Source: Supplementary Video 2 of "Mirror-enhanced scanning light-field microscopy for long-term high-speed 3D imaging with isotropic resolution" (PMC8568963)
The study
The authors place a tilted mirror beneath living samples so that one objective records a direct and a mirrored view together, and compare 3D volumes reconstructed with the mirror constraint (MiSLFM) with those from ordinary scanning light-field microscopy (sLFM).

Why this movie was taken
It is the live two-colour test on cultured NRK cells, grown on a fibronectin-treated mirror and kept at 37 °C. The cells express TSPAN4-GFP (cyan, cell membrane) and Mito-DsRed (magenta, mitochondria). No drug or other treatment is described. Left panel: sLFM; right panel: MiSLFM; both are 3D renderings in a gridded box. Imaging used a 40×/0.8 NA water objective at 2 volumes per second, over about 90 × 70 × 70 µm. The printed clock runs from 0.0 to 1345.5 s; the 300 movie frames work out at about 4.5 s apart. The scale bar appears to read 10 µm.

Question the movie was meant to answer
How do the membrane and mitochondria look in 3D in the two reconstructions, and do their shape, position or brightness change during the recording?

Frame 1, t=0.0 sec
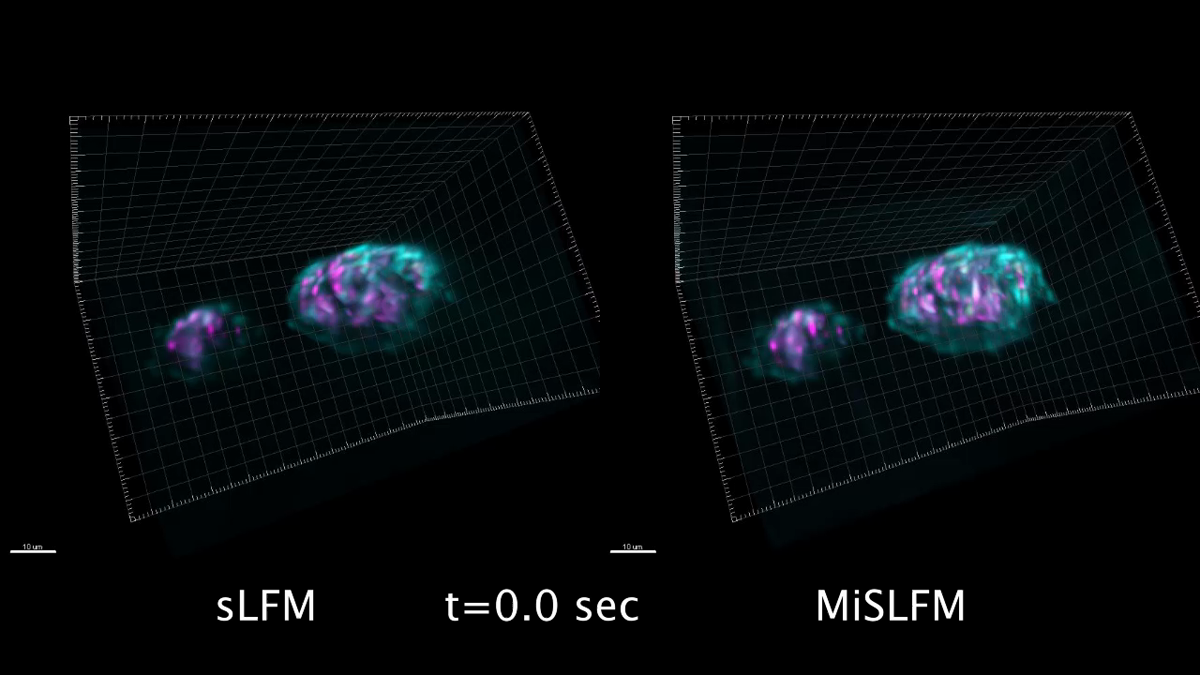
These are NRK cells, a rat kidney line, gripping a fibronectin-coated mirror, probably through integrins. TSPAN4-GFP is a four-pass tetraspanin that marks the plasma membrane; in other work it also labels endocytic vesicles, retraction fibres and migrasomes. Mito-DsRed fills the mitochondria, which make ATP and are normally carried along microtubules while they fuse and divide. Actin and adhesion set the cell's outline, so the two markers can report surface remodelling and organelle movement separately. With no treatment described, the recording probes spontaneous behaviour, and whether the mirrored view resolves it better in depth.

At the start, two separate cells are present. The larger, roughly 35 µm across including a short projection at its far end, has a domed TSPAN4 shell enclosing many short or clumped mitochondria. Near its middle, mitochondria already form an upright streak beside a small mitochondria-poor gap. Its membrane forms a thin skirt beyond the mitochondria along one side. The smaller cell has weaker TSPAN4 signal around a compact mitochondrial cluster, perhaps because it expresses less reporter. NRK cells usually flatten as they spread, so these rounded forms suggest incomplete spreading, though the oblique view and limited axial resolution could exaggerate their height. Mitochondria remain inside the membrane outline, with no obvious sign of rupture. MiSLFM separates shell from contents more clearly, including the streak and the projection.

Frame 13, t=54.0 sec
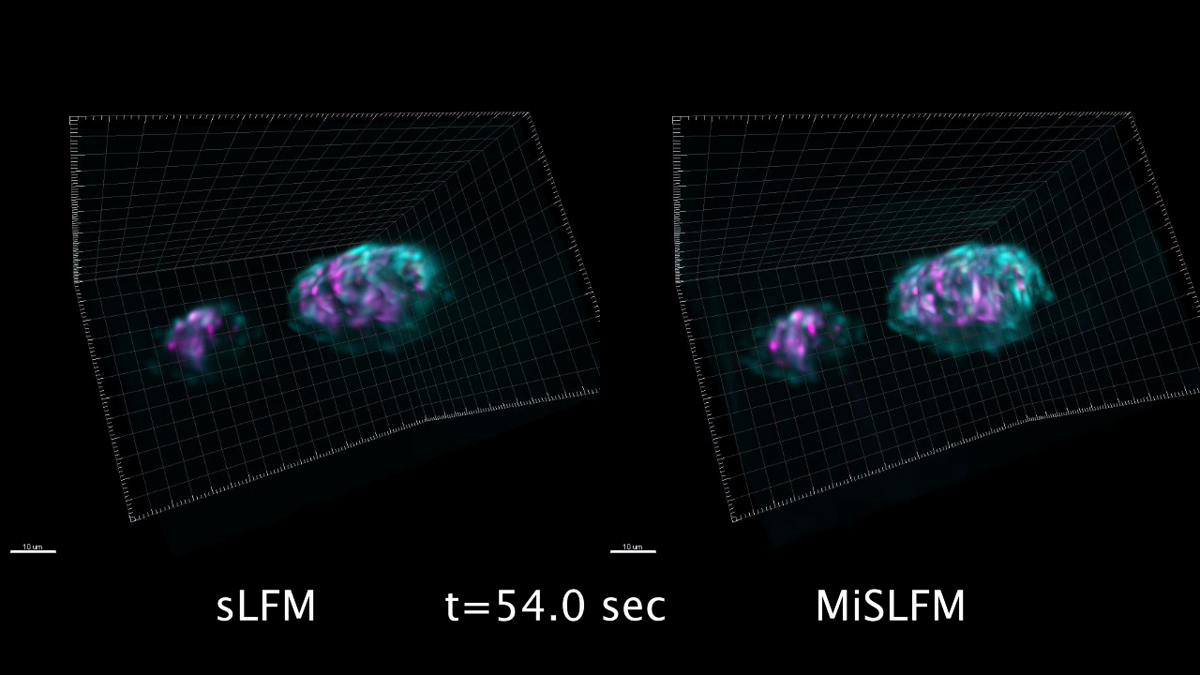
Both cells hold their overall shape over this minute while their contents shift slightly, as expected if adhesion and cortical actin keep the outline steady while organelles move locally. Neither cell visibly spreads, retracts or travels, and the larger cell keeps its membrane skirt and far-end projection, though the projection's edge changes subtly.

The clearest internal change is in the smaller cell. Part of its mitochondrial cluster that began as a diffuse patch resolves, from about 27 s, into a distinct bright spot that persists beside the one at the cluster's edge. Mitochondria there have probably slid or turned by about a micrometre, through short motor-driven steps or jostling by the cytoskeleton. Fission could look similar, but no single mitochondrion can be followed through a split. The larger cell's mitochondria also change in local brightness, yet remain spread through its interior without wholesale clustering. Neither marker fades markedly, so there is no obvious early bleaching or light damage.

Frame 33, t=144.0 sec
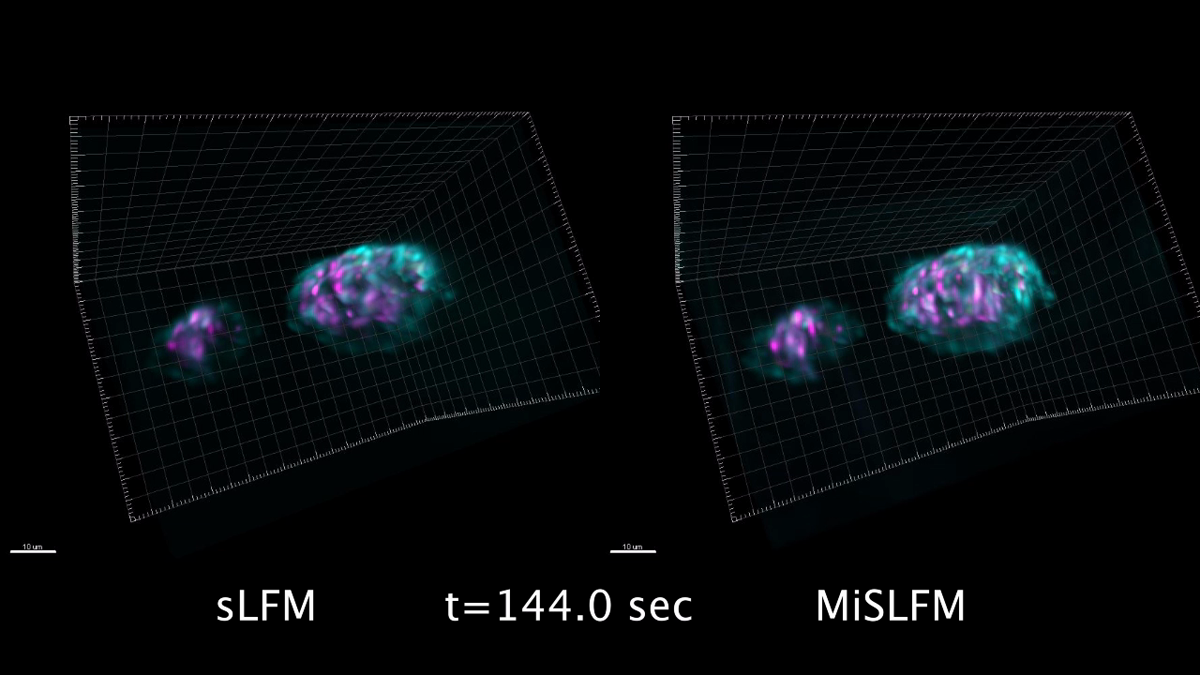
Both cells remain anchored and keep their outlines over these 90 s, so remodelling is still mainly internal and local. The larger cell retains its TSPAN4-rich upper surface, thin skirt and far-end projection. Its mitochondria still occupy much the same territory, and their bright clumps shift only slightly around dimmer gaps. This fits organelles held within a crowded cytoskeleton, making short movements rather than long microtubule runs, though several volumes per minute of rendered view cannot show whether motors or passive jostling dominate.

In the smaller cell, a diffuse strand in the middle of the mitochondrial cluster gains a more compact bright spot by about 100–112 s, and it persists to 144 s. Mitochondria have probably gathered or turned there; fusion or a change in depth could look similar. A few small mitochondrial spots stay separate from the cluster, within the TSPAN4 outline, without visibly joining it. The smaller cell's faint membrane edge is harder to see in sLFM, but MiSLFM still shows it, arguing against real retraction.

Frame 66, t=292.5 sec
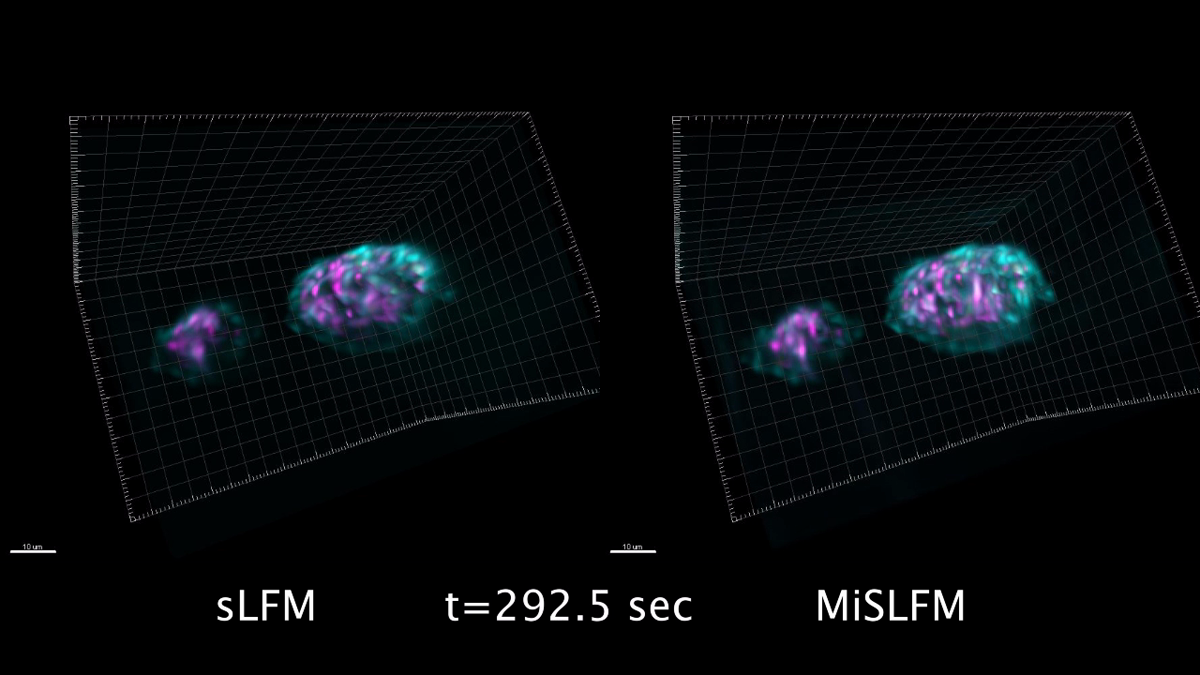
Both cells stay anchored with almost unchanged outlines, so after nearly five minutes there is still no sign of spreading, migration or rounding up. The larger cell keeps its skirt and far-end projection, suggesting that adhesion and cortical tension remain balanced.

Within the larger cell, the upright mitochondrial streak near the middle, present since the start, keeps its place and stands out a little more from its neighbours by 292.5 s. It is probably one mitochondrion seen along its length or several lying stacked, with nearby organelles shifting aside; blur in depth could also join separate organelles into a streak. A small mitochondrial spot shows in the upper part of the gap beside it from about 220 s. Neighbouring clumps largely hold their places, favouring confined motion over long-range transport.

In the smaller cell, the mitochondrial spot at the cluster's outer edge gradually dims while the low central spot persists, so this is local rearrangement rather than general fading. A separate mitochondrial spot toward the larger cell lasts to 270 s, then looks weaker at 292.5 s; it may have moved in depth, and one dim view does not establish its loss.

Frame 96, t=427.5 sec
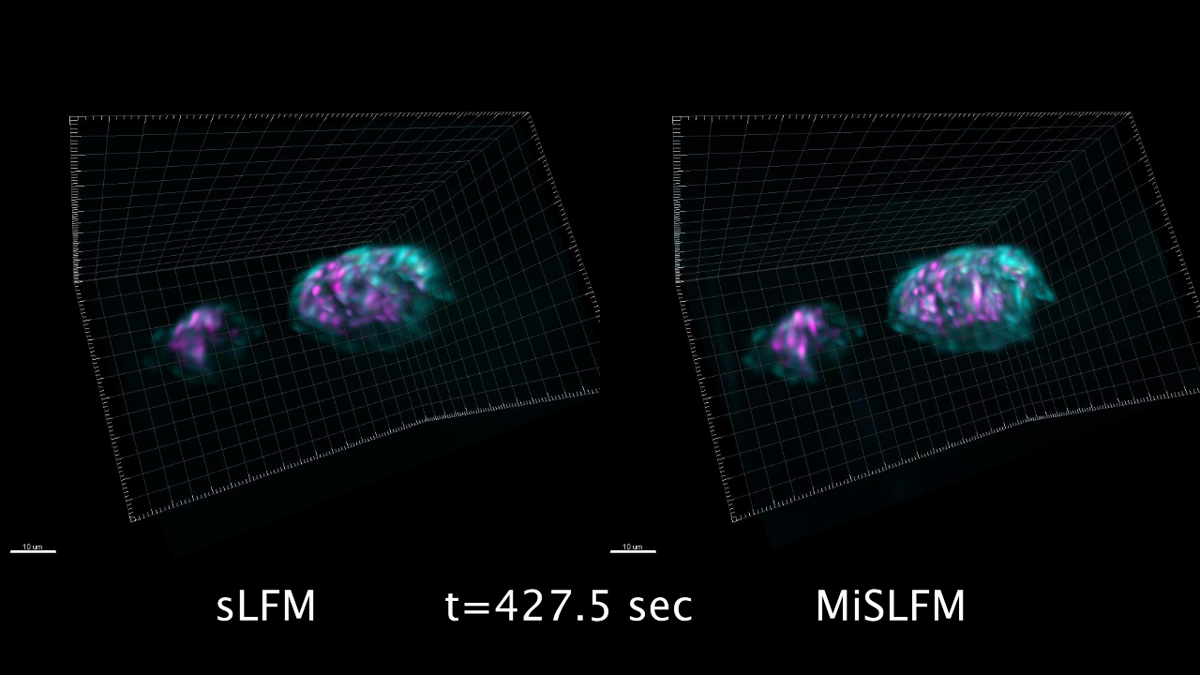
Both cells remain anchored, but the larger cell's surface is slowly remodelling at its far end. Earlier, a TSPAN4-rich rib ran from the upper membrane out to the tip of the projection. That rib now dims, the area beneath it fills in, and the lower rim brightens by 427.5 s, so the projection looks like a triangular sheet with a sharp lower edge. Local actin forces have probably spread or refolded the membrane there; a tilt of the projection could look the same. There is no sign of a long retraction fibre or a released vesicle.

Inside this cell, the upright mitochondrial streak has now persisted for over seven minutes in the same place. That makes a chance alignment unlikely and favours a stable bundle or elongated mitochondrion, although axial blur could still lengthen it. Neighbouring clumps largely keep their places.

The smaller cell's mitochondria also stay clustered, though the spot at the cluster's outer edge, which had recovered by about 380 s, weakens sharply by 427.5 s. The separate spot toward the larger cell fades to a faint smear, so it has probably spread or moved in depth.

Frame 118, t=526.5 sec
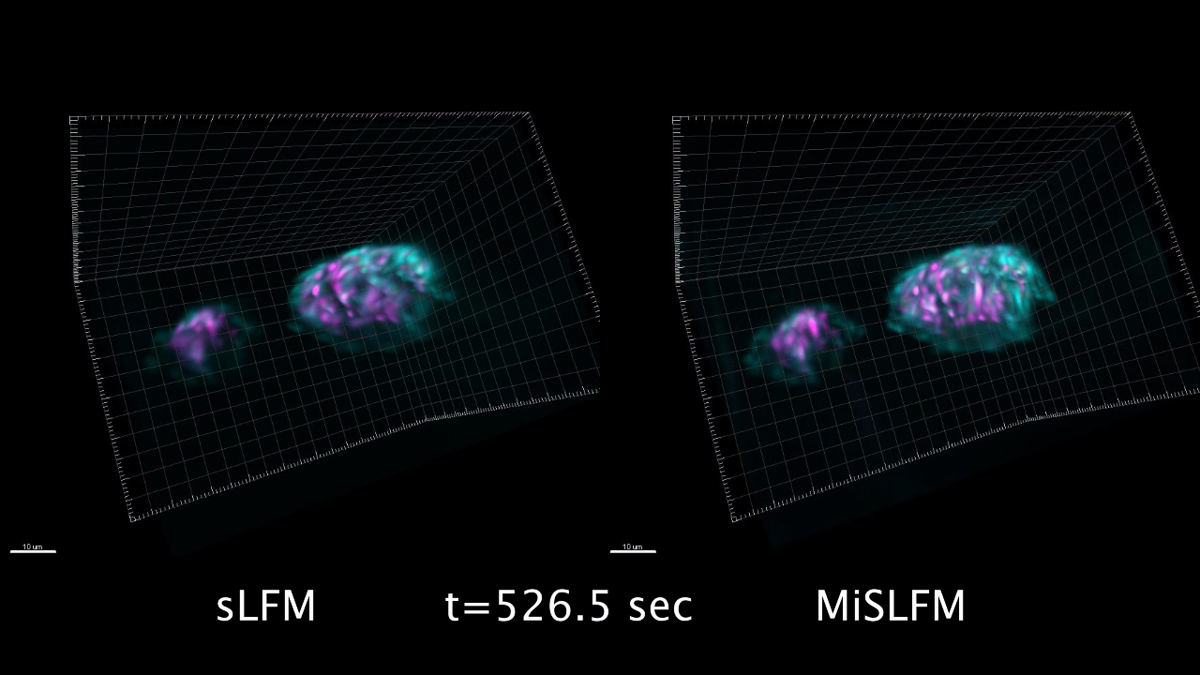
The smaller cell's mitochondria shift together toward the larger cell while both cells stay anchored. The spot low in the middle of the cluster, conspicuous at 427.5 s, weakens from about 460 s and is a paler patch from 477 s on. The outer-edge spot and the top of the cluster dim as well, while the spot facing the larger cell stays bright or brightens. The cluster's centre of signal moves about half a micrometre that way, but its total Mito-DsRed signal falls by only about a twentieth. Redistribution therefore fits better than bleaching: the mitochondria have probably slid, tilted or spread toward that side, pulled by motors or pushed by the cytoskeleton. Mito-DsRed mainly reports where mitochondria are, so the dimming does not by itself show a loss of membrane potential.

In the larger cell, the upright mitochondrial streak persists, further supporting a stable bundle or elongated mitochondrion. Mitochondria bordering the skirt become somewhat more distinct as a row of spots, but do not visibly enter it. The projection keeps its triangular outline although its TSPAN4-rich lower rim dims, so the earlier remodelling is relaxing rather than progressing to retraction.

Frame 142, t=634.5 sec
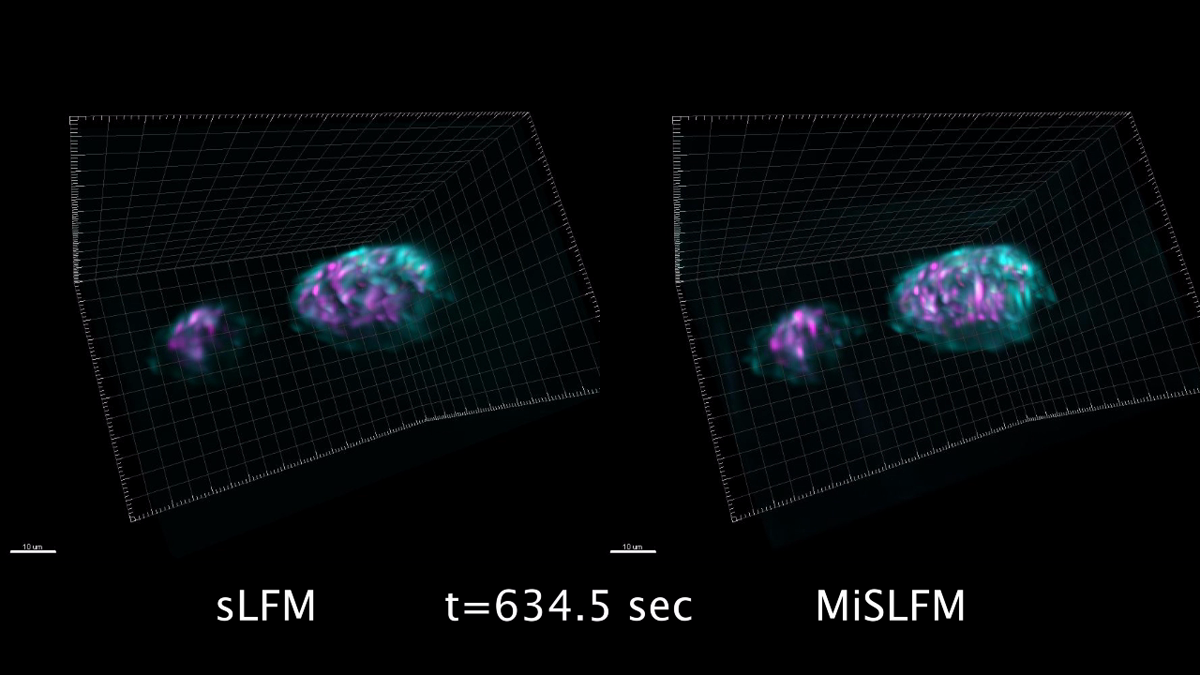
The smaller cell now begins to remodel its surface while its mitochondria swing back. On the side away from the larger cell, TSPAN4 gathers from about 560 s into a small bright spot near the membrane's outer tip, still strengthening at 634.5 s. Membrane there has probably gathered into a short fold or protrusion tip, or TSPAN4 has clustered within it. The spot also appears in sLFM, which makes a mirror-reconstruction artefact less likely.

The mitochondrial cluster returns toward its earlier position. The pale patch low in the cluster sharpens into a compact spot from about 580 s, the outer-edge spot brightens, and the top of the cluster stands out again by 634.5 s. Recovery at the same places suggests a reversible change in position, packing or tilt rather than lost mitochondria or bleached Mito-DsRed. Motor pulling and cytoskeletal jostling could both do this; fusion and fission cannot be resolved here.

In the larger cell, the upright mitochondrial streak persists and its neighbours largely hold their places, so the two cells differ in how much their mitochondria rearrange. Its skirt and projection keep their outlines, though the projection's TSPAN4-rich rim fades further.

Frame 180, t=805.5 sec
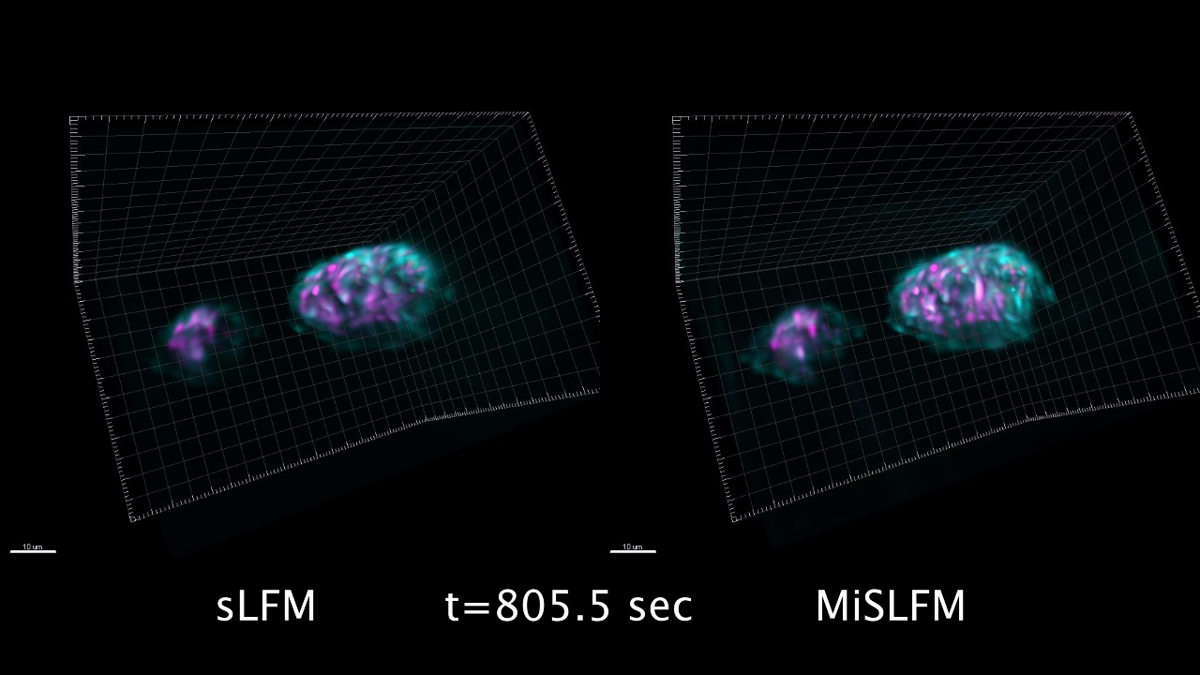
The smaller cell's TSPAN4 gathering at its outer edge proves temporary. The spot is brightest at about 700-725 s, then fades through about 770 s and has largely dispersed by 805.5 s, in both reconstructions. A short fold or protrusion tip has probably relaxed, or clustered TSPAN4 has spread out; a tilt could look similar. Nothing is seen left behind.

In that cell, the outer-edge mitochondrial spot is prominent through about 720-747 s, then softens by 805.5 s. The low central spot and its neighbour dim from about 690 s and only partly recover, while the top and the side facing the larger cell remain bright. Mito-DsRed in the larger cell does not decline, so repacking or a depth shift is more likely than bleaching.

In the larger cell, the upright mitochondrial streak persists, and the gap beside it, visible since the start, clears further from about 700 s as a mitochondrial spot leaves it. On the flank toward the projection, a small TSPAN4 dot brightens from about 740 s and is strongest near 805 s; it may be a vesicle or a tiny surface fold. The projection and skirt persist, with only slight drawing-in of the skirt's edge.

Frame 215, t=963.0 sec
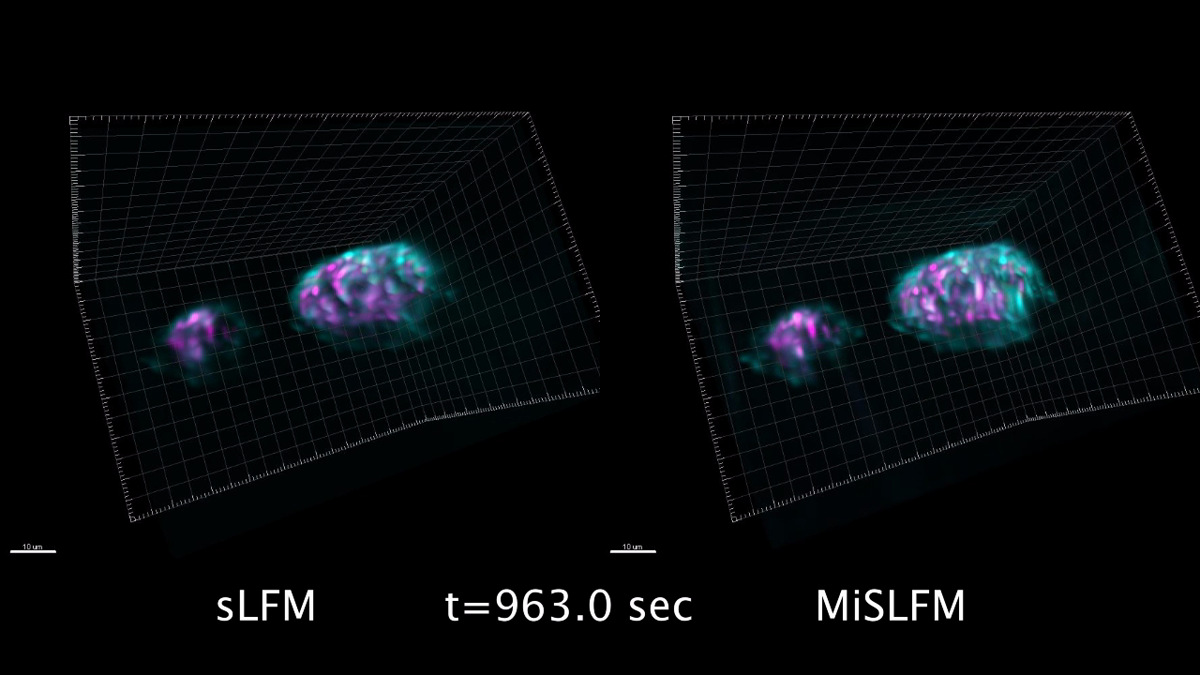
Both cells stay anchored while their edges change slightly. At the smaller cell's outer edge, a new TSPAN4 spot appears from about 840 s, slightly farther out than the one that dispersed; by 963 s a second spot lies beside it, at the earlier site. Membrane is probably folding or TSPAN4 clustering there again.

In the same cell, the low central mitochondrial spot brightens to about 860 s, then eases back by 963 s without the full loss seen near 477 s. The outer-edge spot keeps dimming, while the top of the cluster and the side facing the larger cell stay strong and the cell's total Mito-DsRed signal recovers, so bleaching remains unlikely. Small mitochondria between the cluster and the membrane facing the larger cell become more distinct.

In the larger cell, the upright mitochondrial streak and the gap persist. On its flank toward the projection, an upright TSPAN4-rich band becomes somewhat clearer after about 860 s, probably from tighter membrane folding, although vesicles gathering beneath it could look similar; the small dot nearby fades. The skirt dims and its edge draws in slightly while TSPAN4 on the upper surface holds steady, which suggests slight local retraction or thinning.

